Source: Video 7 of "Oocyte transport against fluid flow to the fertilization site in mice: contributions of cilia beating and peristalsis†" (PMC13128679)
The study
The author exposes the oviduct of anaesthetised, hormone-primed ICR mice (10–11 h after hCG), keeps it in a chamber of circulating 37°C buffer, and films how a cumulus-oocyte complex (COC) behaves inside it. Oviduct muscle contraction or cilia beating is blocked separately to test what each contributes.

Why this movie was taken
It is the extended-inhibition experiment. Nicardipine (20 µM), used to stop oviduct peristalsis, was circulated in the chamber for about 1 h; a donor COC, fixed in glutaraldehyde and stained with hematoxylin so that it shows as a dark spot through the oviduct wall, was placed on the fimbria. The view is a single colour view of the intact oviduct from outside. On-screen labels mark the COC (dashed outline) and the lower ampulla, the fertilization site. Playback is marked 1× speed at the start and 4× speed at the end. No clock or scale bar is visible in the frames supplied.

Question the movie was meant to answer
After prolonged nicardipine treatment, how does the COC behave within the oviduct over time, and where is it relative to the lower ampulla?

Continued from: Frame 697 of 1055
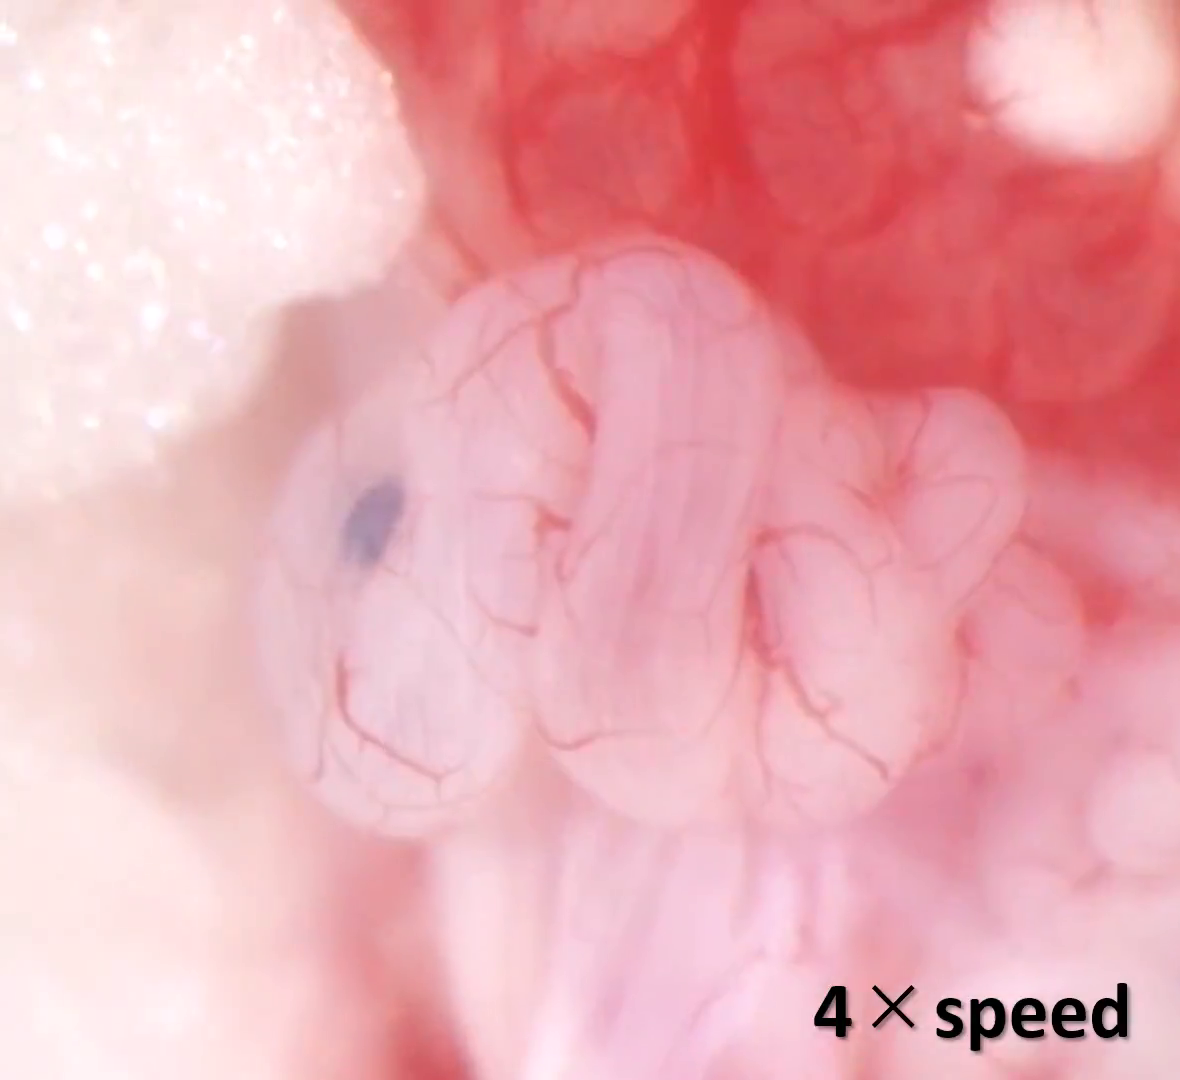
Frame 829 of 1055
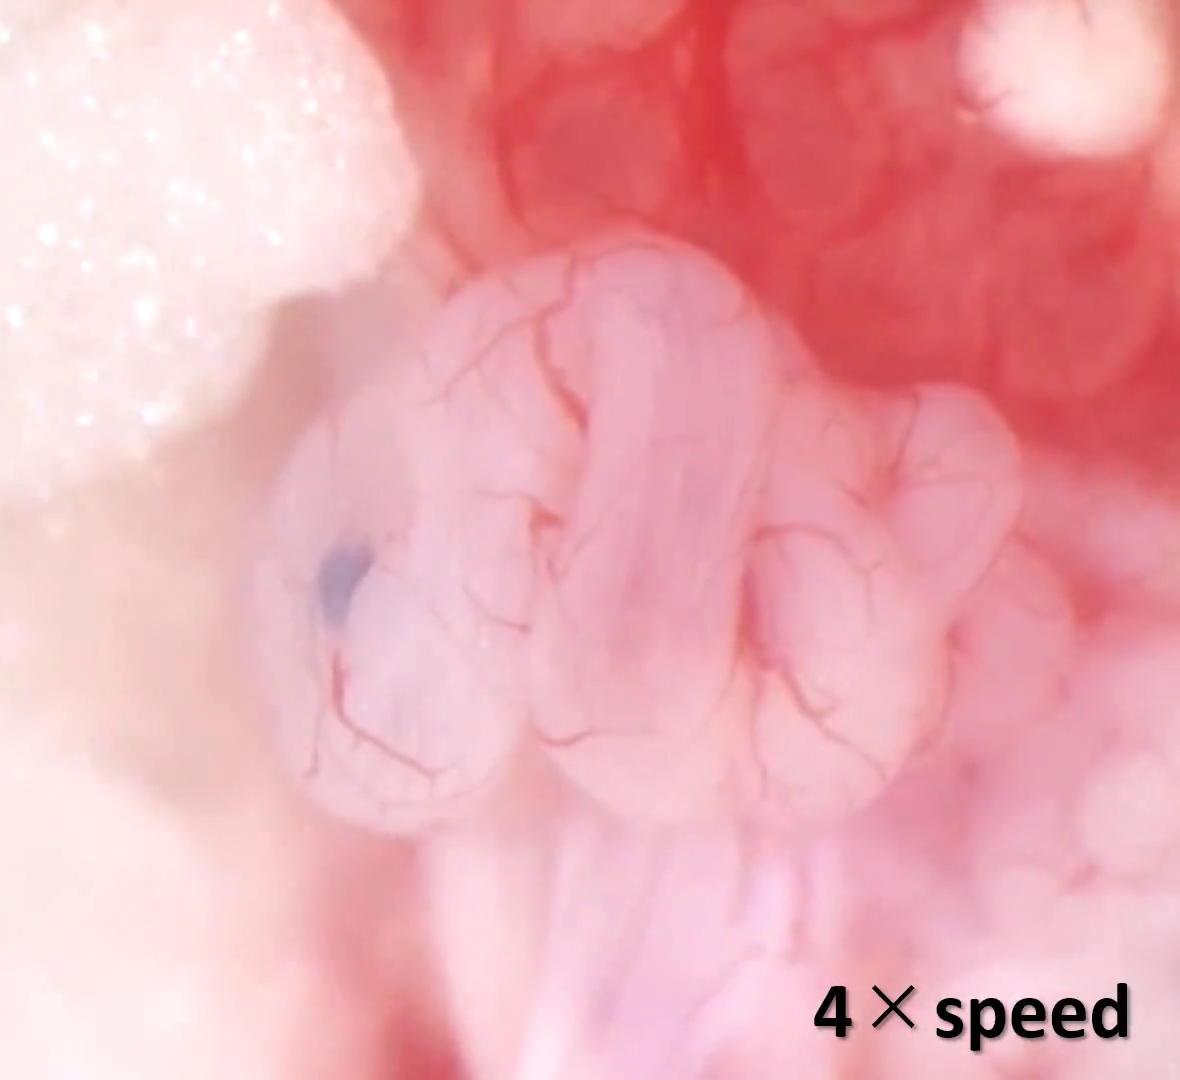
The COC first retreats a little more, then turns and moves forward by about its own length. The extra retreat, roughly a quarter of its length, takes it to its greatest distance from the branched vessel since live footage began. The advance that follows is slow at first, speeds up midway, and then stops rather abruptly: the COC holds one position, with its tapered tip a short way from the vessel, for the last 50 or so frames. The coils keep their width and no constriction ring follows it, so ciliated epithelium, perhaps with fluid flow, is the likelier driver while nicardipine quiets muscle; weak residual contraction cannot be excluded.

The COC stops close to where it paused during its earlier retreat and short of its farthest advance, suggesting a repeated obstacle or balance point, such as a bend or narrow space between mucosal folds. Its narrower leading end follows the edge of the adjoining bulge, so it may be partly hidden behind it as well as squeezed. Jolts continue throughout the long hold without shifting it, so breathing alone does not move the COC. The lower ampulla still shows no dark mass: the COC shuttles locally without delivery.

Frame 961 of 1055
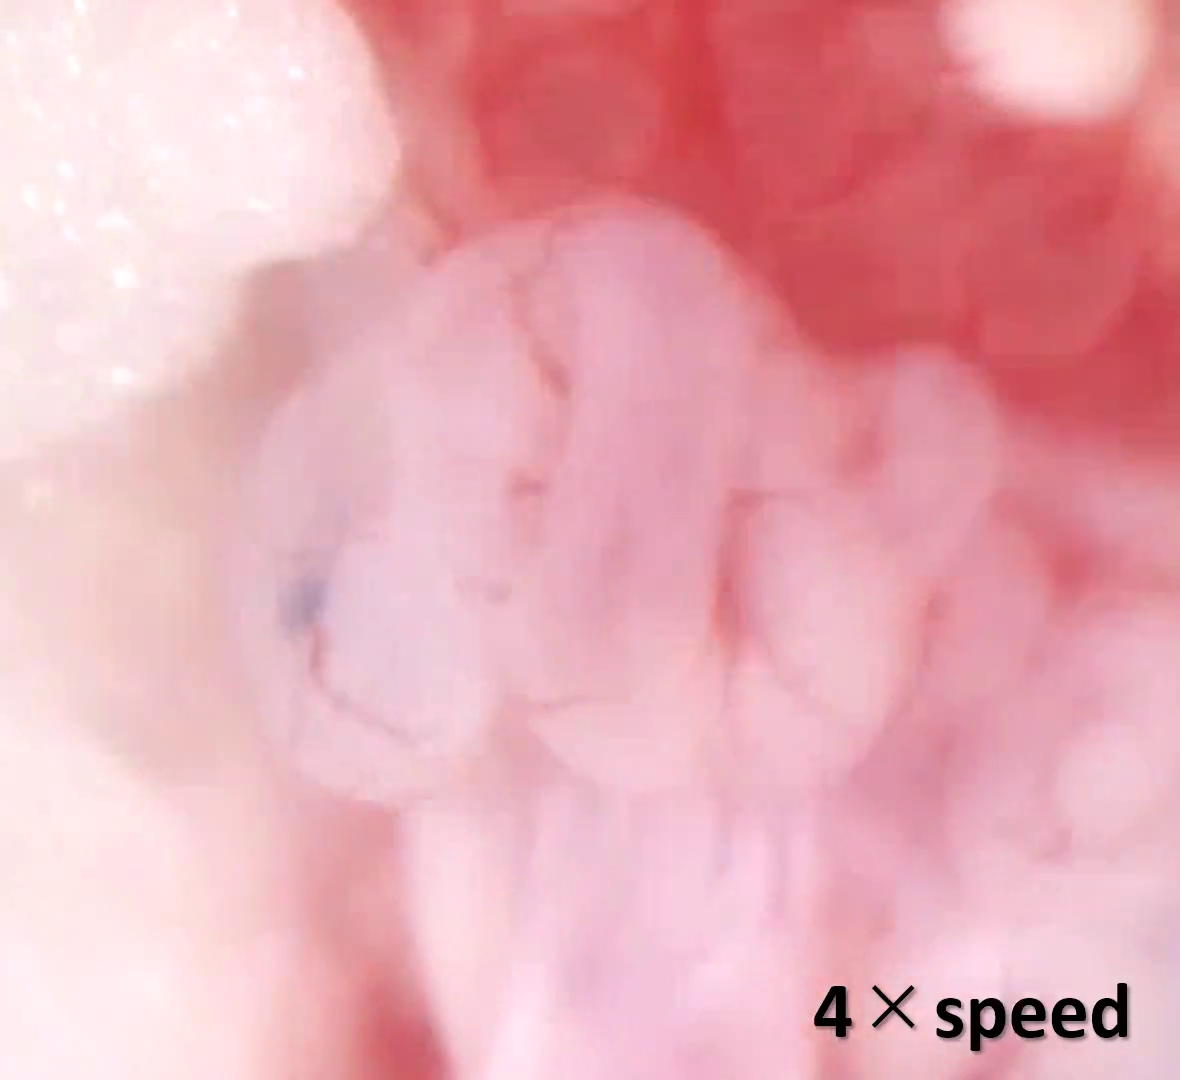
The COC leaves its long hold in a series of surges and small reversals, and finally reaches the branched vessel again. It stays put at first, pushes forward by about a quarter of its length, and drops straight back across a whole-organ jolt, becoming broader and more compact. Two further small surges follow, with a slip back between them. The second stalls briefly, then carries on to the same farthest point the COC reached before, the COC narrowing as it arrives. Turning back or stalling repeatedly over this short stretch strengthens the idea of a local obstacle, perhaps a bend or tight gap between mucosal folds, where ciliary traction presses the COC in and elastic recoil or fluid backflow returns it. The matching change in outline fits that, although the adjoining bulge could simply hide part of the COC as it advances.

No coil narrows during the reversals or the renewed advance, so peristalsis remains an unlikely driver, but weak residual contraction is not excluded. The oviduct is now in another whole-organ jolt, probably a breath; the COC's tip lies close to the vessel, but blur makes its exact advance uncertain. The lower ampulla shows no dark mass, so movement persists under nicardipine without delivery to the fertilization site.

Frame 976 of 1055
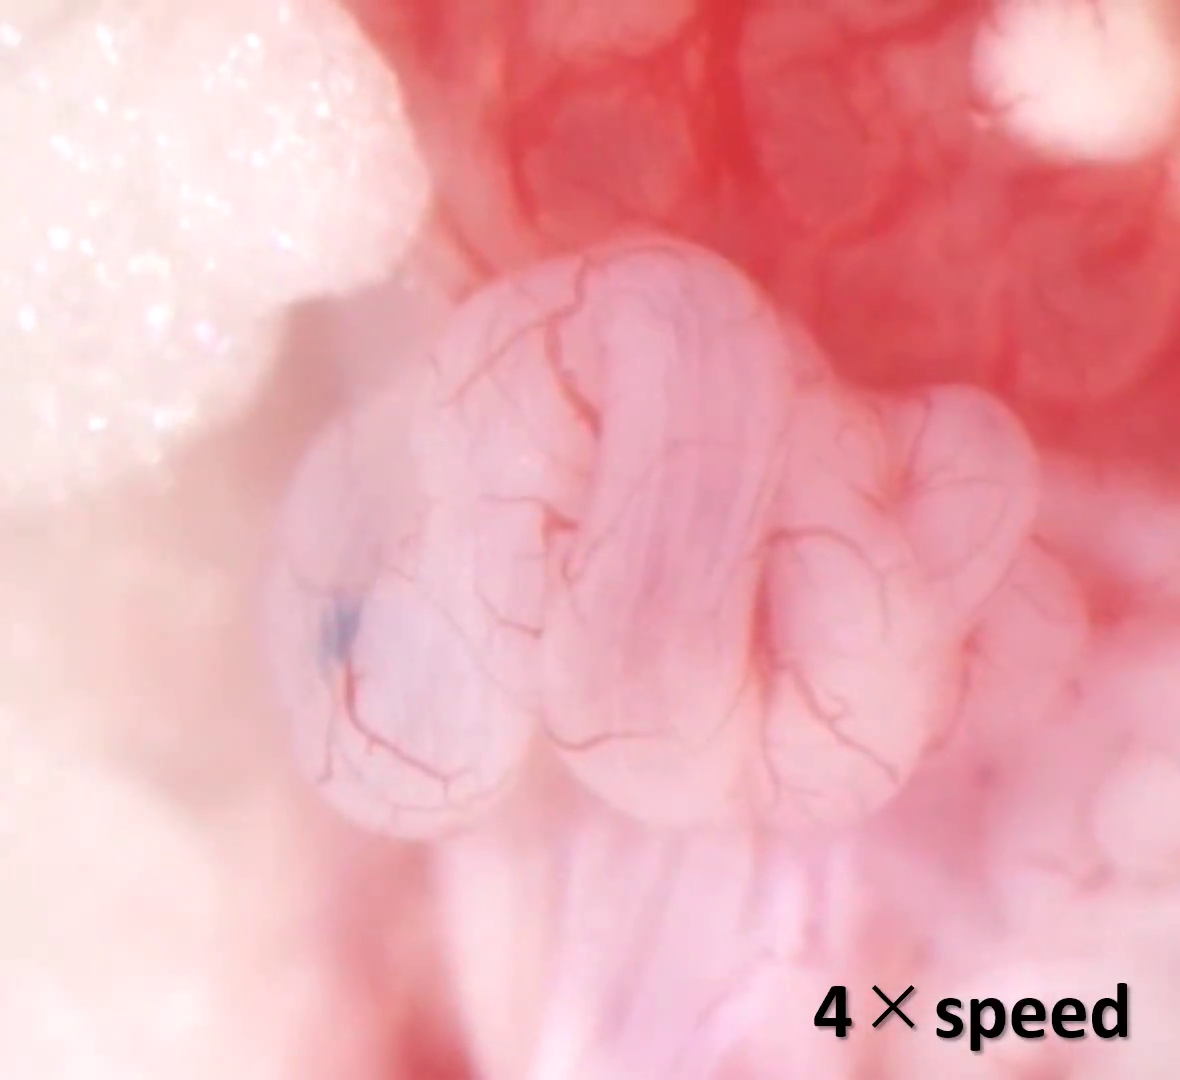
The COC holds its forward position at the branched vessel through the end of one whole-organ jolt and a second, stronger one. Once the oviduct settles between the jolts, the COC's tip lies just at the vessel, confirming that its renewed advance was real movement inside the tube and not an effect of blur. It is still there after the second jolt, so neither jolt drives it past this point nor shakes it back.

The coils and neighbouring tissue move and recover together within a few frames at 4× playback, with no segment left narrowed, again favouring a breath or other body movement over peristalsis. Because the COC stays put, such movements alone are a weak explanation for its earlier retreats; slow recoil or fluid backflow remains possible. The COC stays narrow and streaked lengthwise, as in its earlier approaches, probably pressed between mucosal folds or partly hidden by the adjoining bulge. Ciliary traction may be holding it there, but friction could too. The lower ampulla, back in focus, shows no dark mass.

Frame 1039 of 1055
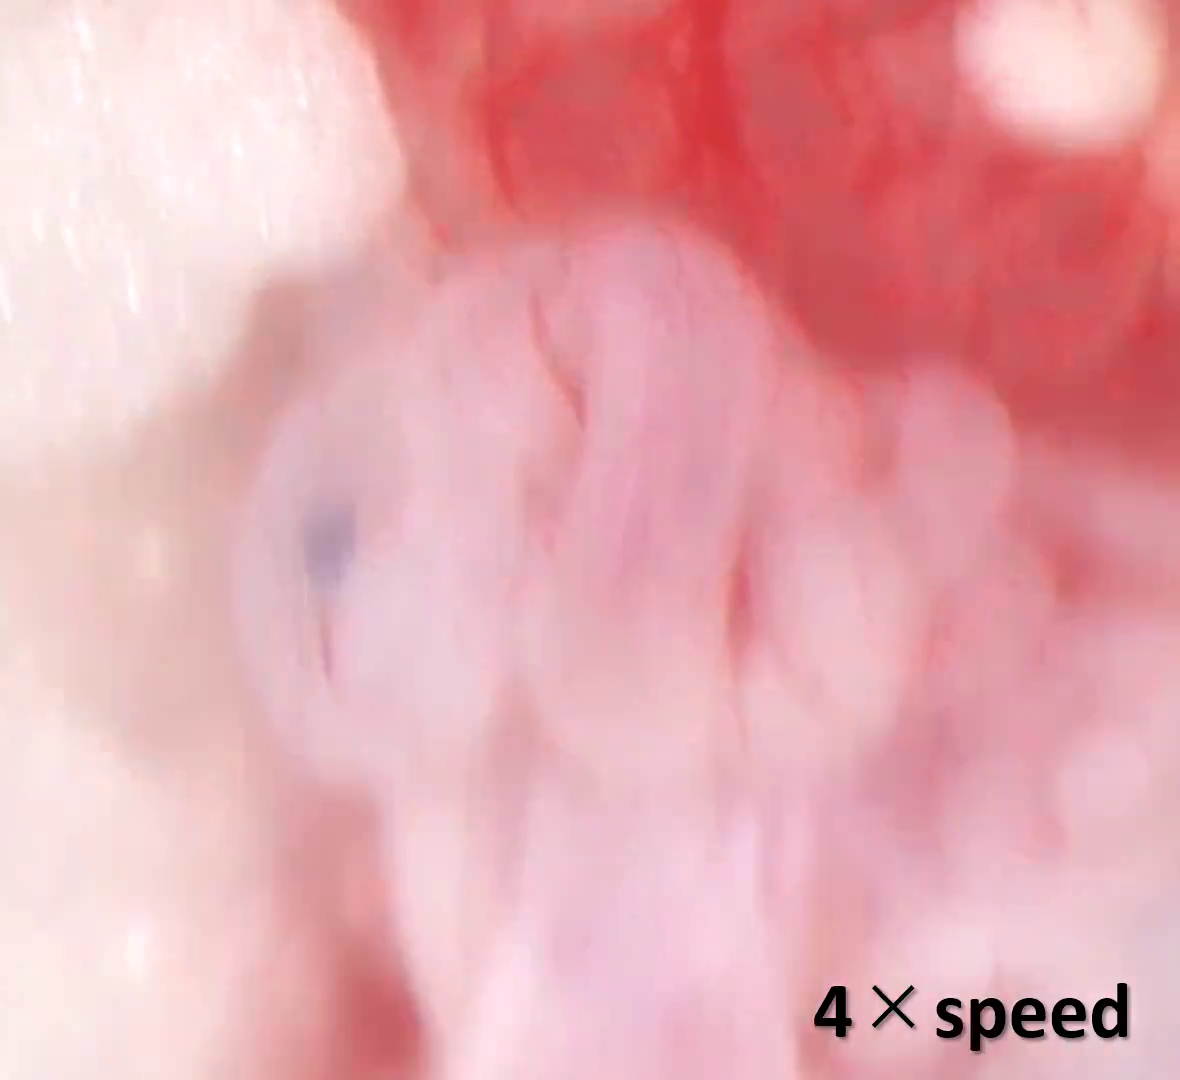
The COC slips back again from the branched vessel, so its hold at the forward position was only temporary. It retreats by about two-thirds of its length in some 20 frames, moving in the steady frames between jolts as well as across them, and the fast part is over before the strongest whole-organ displacement of this interval. That displacement leaves it in place. Body movement alone therefore does not explain the retreat, though the milder jolts during it could have helped. Elastic recoil from between mucosal folds, fluid backflow or weak residual contraction are other candidates.

The COC broadens and darkens as it withdraws, as in earlier retreats, which fits release from a tight space or emergence from behind the bulge. It then turns and creeps forward by up to a quarter of its length while narrowing, perhaps as ciliated epithelium regains traction, until another jolt blurs its position.

No coil narrows locally. The COC keeps moving back and forth under nicardipine, and the lower ampulla shows no dark mass while in focus, so late in the movie it still has not been delivered.

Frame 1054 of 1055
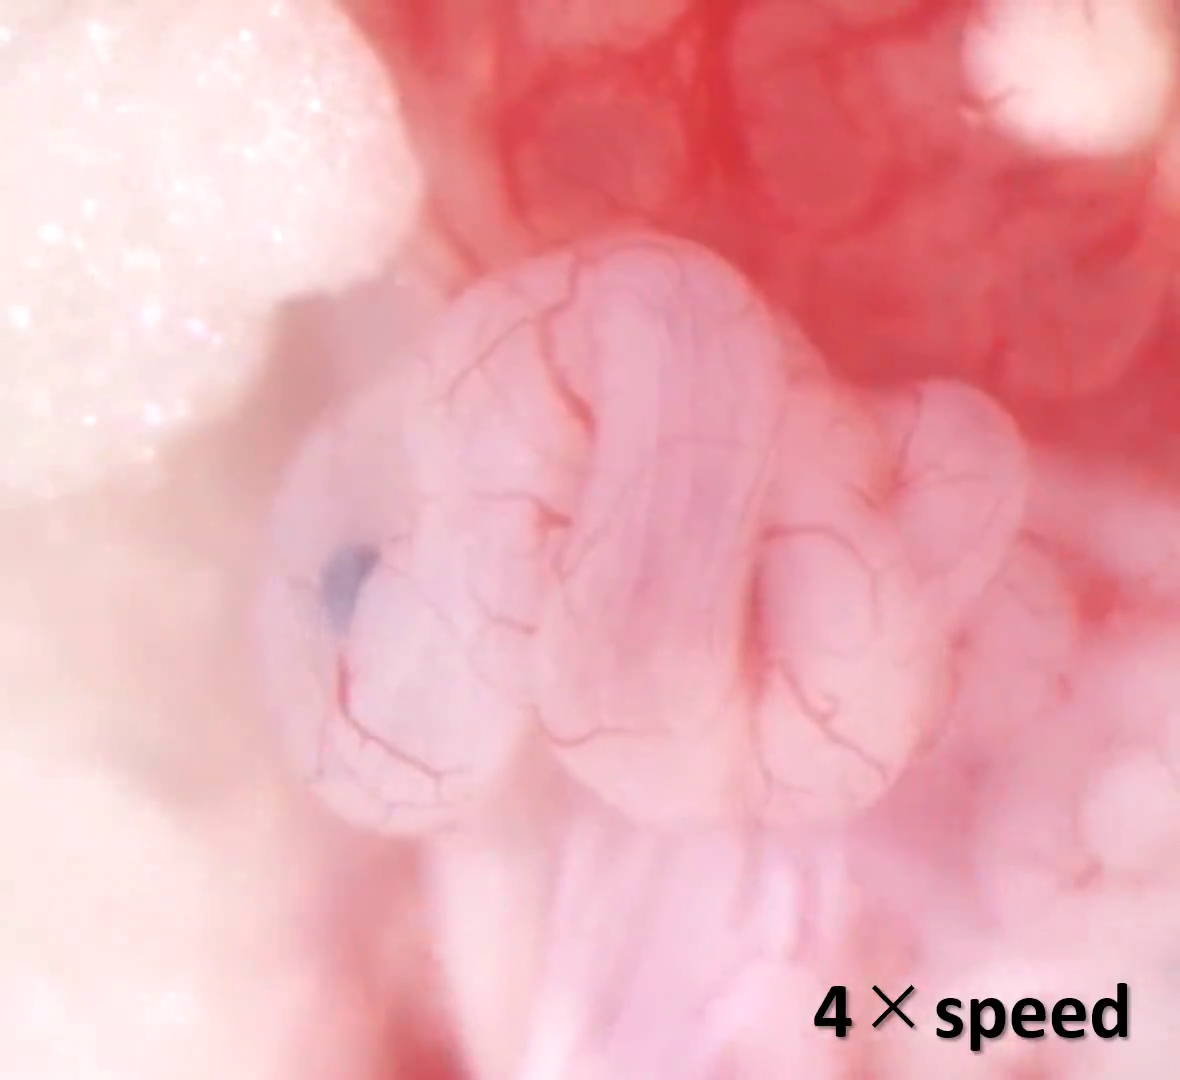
The COC ends the movie still short of the lower ampulla, held in the coil where it began. As the oviduct recovers from one whole-organ jolt and then a milder one, the COC returns to focus as an oblique, tapered body with a small gap to the branched vessel. Any forward creep is too slight to call transport, and neither jolt dislodges it. The coils regain their former arrangement without local narrowing, again favouring breathing or another body movement over peristalsis.

Over the whole movie, the COC moves back and forth and ends only about one COC length ahead of where live footage began. Under prolonged nicardipine, ciliated epithelium probably still pulls on it, but not enough to carry it past this region while filmed. Muscle is not strictly required for the trip: in the study's companion film without peristalsis, the COC does reach the lower ampulla, whereas with cilia blocked it stays in its coil. What stops it here may therefore be a consequence of long inhibition, such as opposing fluid that is no longer cleared or a widened tube with poorer ciliary contact; both are guesses. Cilia and flow are unseen, fixation may add resistance, weak contraction could remain, and slower delivery could follow later.

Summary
The mouse oviduct has two possible motors for moving a COC: cilia on the mucosal folds and smooth muscle in the wall. Nicardipine should quiet mainly the muscle by blocking its L-type calcium channels. The fixed COC is a passive tracer. At frame 1, a held image, it already lay inside a coil beside the lower ampulla. From the start of live footage it shuttled relative to a branched wall vessel: forward about half its length by 177, back a fifth by 205, forward again by 265, then small swings both ways until playback switched to 4× (frame 418). The swings then grew: to the vessel by 560, back about one and a half COC lengths by 721, forward about one length by 780, a hold until 865, small surges and slips, to the same farthest point by 963, back two-thirds of a length by 1000. It ended at frame 1054 about one COC length ahead of its start, in the same coil. No constriction ring was visible. The whole organ and neighbouring fat jolted about every 34 frames at 1× and 8.4 at 4×, a constant rhythm that is probably breathing. Ciliary traction is the likeliest forward drive, but cilia and flow were unseen.

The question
After prolonged nicardipine, the COC stays inside the oviduct and moves back and forth within one coil. It never appears in the lower ampulla. Frame 1 shows the starting position; 418, 560, 721, 829, 963 and 1054 show its changing spacing from the vessel and the lower ampulla without a dark mass. The movie answers clearly where the COC was while filmed: short of the fertilization site. It answers only partly why. It should not be read as showing that muscle contraction is required: in the study's companion film without peristalsis the COC reaches the lower ampulla, while with cilia blocked it stays in its coil. Together these favour cilia as the forward motor and suggest that something about long inhibition adds an opposing force or weakens ciliary grip. This clip does not directly measure contraction, ciliary beating or flow, and ends before later delivery can be excluded.

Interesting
First, the COC turns back twice at almost exactly the same farthest point (frames 560 and 963), and also pauses repeatedly about half a length short of it. A bend or tight gap between mucosal folds could form a barrier, or opposing forces could balance there. The repeated stall is well supported; its cause is a guess. Sectioning or optical coherence tomography of that coil, and washing out nicardipine, would test it.

Second, the COC retreats by more than its own length without visible peristalsis, including in quiet frames between breaths. In other mouse work, oviductal fluid flows toward the ovary against the ciliary beat, and COC arrest at the ampullary-isthmic junction was modelled as a balance of the two [PMC7902839]. Fluid that quiet muscle no longer clears could similarly push the COC back here; recoil from folds or residual contraction are alternatives. I am confident of the retreat, not its cause. Tracer beads or dye and wall-diameter tracking would help; additionally blocking cilia would show whether shuttling needs them.

Third, the COC narrows on approach and broadens on retreat. It could be deforming, turning or passing behind the adjoining bulge. I am moderately sure of the pattern but unsure of the mechanism. Three-dimensional imaging, comparing fixed with unfixed COCs, would distinguish these and show whether fixation adds resistance.

